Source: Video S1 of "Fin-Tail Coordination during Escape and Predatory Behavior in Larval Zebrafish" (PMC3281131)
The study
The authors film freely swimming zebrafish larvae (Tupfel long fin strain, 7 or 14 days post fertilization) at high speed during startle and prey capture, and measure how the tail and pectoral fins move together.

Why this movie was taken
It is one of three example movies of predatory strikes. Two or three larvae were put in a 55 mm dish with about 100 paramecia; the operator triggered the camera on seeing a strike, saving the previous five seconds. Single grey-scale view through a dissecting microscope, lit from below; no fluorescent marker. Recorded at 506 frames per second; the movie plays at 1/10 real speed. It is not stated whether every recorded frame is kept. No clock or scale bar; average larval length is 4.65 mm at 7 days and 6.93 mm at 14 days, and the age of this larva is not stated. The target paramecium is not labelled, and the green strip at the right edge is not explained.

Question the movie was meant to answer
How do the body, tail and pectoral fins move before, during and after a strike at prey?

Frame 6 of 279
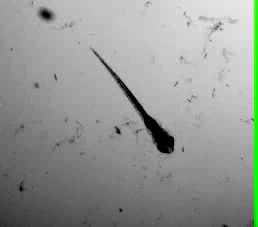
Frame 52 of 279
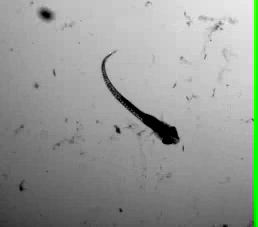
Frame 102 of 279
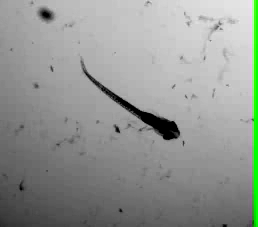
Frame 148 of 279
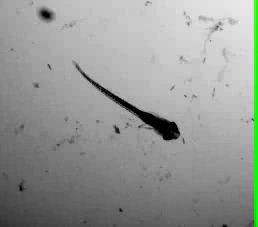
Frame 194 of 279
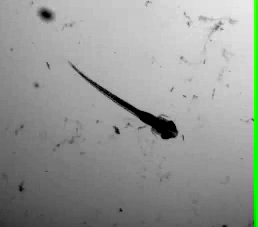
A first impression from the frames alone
The paired fins start each bout and the one-sided tail bend follows, in both bouts. Per the notes, the fins began to sweep forward at about frame 33, roughly 4–6 ms before any visible tail bend. The strike bout repeats the order: fins from about frame 186 (366 ms), renewed tail bend from about frame 190 (375 ms). Two bouts with the same order make chance less likely. Inference: descending commands may recruit fin motor neurons ahead of axial ones, perhaps to cancel the forward thrust of the coming tail bend. Alternatively, early axial activity may be too weak to see, or the light fins may simply move sooner than the heavier trunk under simultaneous drive.

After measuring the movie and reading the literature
Larval zebrafish fins usually move before the tail
In hunting zebrafish larvae a pectoral fin was seen to move a few thousandths of a second before the tail in 10 of 12 measured movements (both in this movie), an order the source paper's own graphs already show.

What cannot be tested comes first. The proposed cause, commands reaching fin motor neurons before axial ones, needs paired nerve or muscle recordings, and none exist here. The movies also lack a short-latency startle as a negative case. And one check went partly against the claim: in the third movie a properly fitted body axis gave fin-first in 3 of 5 events, not all. An earlier S3 measurement used a misplaced axis and is withdrawn.

What is seen: this larva makes a J-turn and then a strike, and in 2 of 2 bouts the fins visibly move first. If the lamp flickers at 100 Hz, the movie keeps every frame at 506 per second. In the J-turn both fins cross threshold at frame 33 and the mid-tail at 36, about 6 ms later; in the strike bout 186 and 190-191, about 8-10 ms. Enlarged frames show the fins swung out from a body that still looks unbent. Against this, the trunk behind the head shifts by about a tenth of a pixel at frames 31-33 of the J-turn, no later than the fins, and the whole body drifts with the fins in the strike bout. True axial onset may therefore be closer to fin onset than the visible lag. "One-sided" fits only the J-turn.

Over all three movies the first fin leads the first axial signal in 10 of 12 events, by at least two frames in 8, and both fins lead in only 6. The two reversals are explained by eye: in one the lower fin is out before the tail bends visibly, in the other the fins were already open in the baseline before the S-start. I report them as failures of the detector count, and claim the order as usual, not invariable.

The source paper already holds this. Fig 6A is this movie's strike and its fin traces rise before the clear tail bend; Fig 5B shows a J-turn with fins about 10 ms ahead, probably this one (inference); Fig 1E looks similar. Figs 2 and 3A show closed fins in short-latency startle. The text states fins-first only for long-latency startles. What remains new is a measured lag for hunting bouts.

On cause, short lags and the early trunk shift lean toward shared drive and a slower trunk; the longer strike lag and a nearly fin-only event in S2 lean toward separate fin drive. Neither is settled, and cancelling thrust is untested.

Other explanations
Shares below are for the main cause. 1) Fin motor neurons recruited first by descending command: about 30%. For: lags of 4 frames in the main strike and S3 201/205, fins open well before the S-start, a nearly fin-only event in S2 at 143. Against: lags of 1 frame in 2 of 12 and 2 reversals; no nerve record.
2) Simultaneous drive with a slower trunk: about 45%. For: short lags, early weak trunk signal at 31-34. Against: the longer lags above, though trunk inertia could still stretch them.
3) Detection bias (a thin fin crosses threshold sooner than a sub-pixel bend): about 20%; it certainly lengthens the lag, by an unknown 1-3 frames. Against as the whole cause: fins stand at right angles to a body still straight to the eye.
4) Frame order, flicker or compression artefact: about 5%.
5) Purpose, cancelling forward thrust: not testable here; the paper suggests preventing counter-rotation or backward creep.

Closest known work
PMC3281131 (opened) is nearest: same movie, same order plotted, and stated for long-latency startle. Left as new: only a measured lag for these hunting bouts. PMC6783269 (passages opened): fin-body synergy in climbing swims at 40 Hz; no fin-tail onset order in the passages read. PMC3675323 (passages opened): feeding kinematics, no fin-first order in the passages read. PMC4074221 (Patterson 2013) not openable. Green and Hale 2012 seen only in a reference list.

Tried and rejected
Withdrawn: the S3 numbers from a check (fin 8 vs tail 15-18, fin 106 vs tail 110). Its hand-placed body axis lay several pixels off the fish; with an axis fitted to the fish the result was 3 of 5, not 2 of 2. In a check the first S3 event also has a control region that crosses at 18, and fins open during the last event's baseline. Temporal-percentile background failed, replaced in a check. Onset script failed on S3. Head-frame fin trace was noisy and used only for rough timing. Duplicate or dropped frames do not explain the lag. Three fin-timing searches returned the source paper as closest.

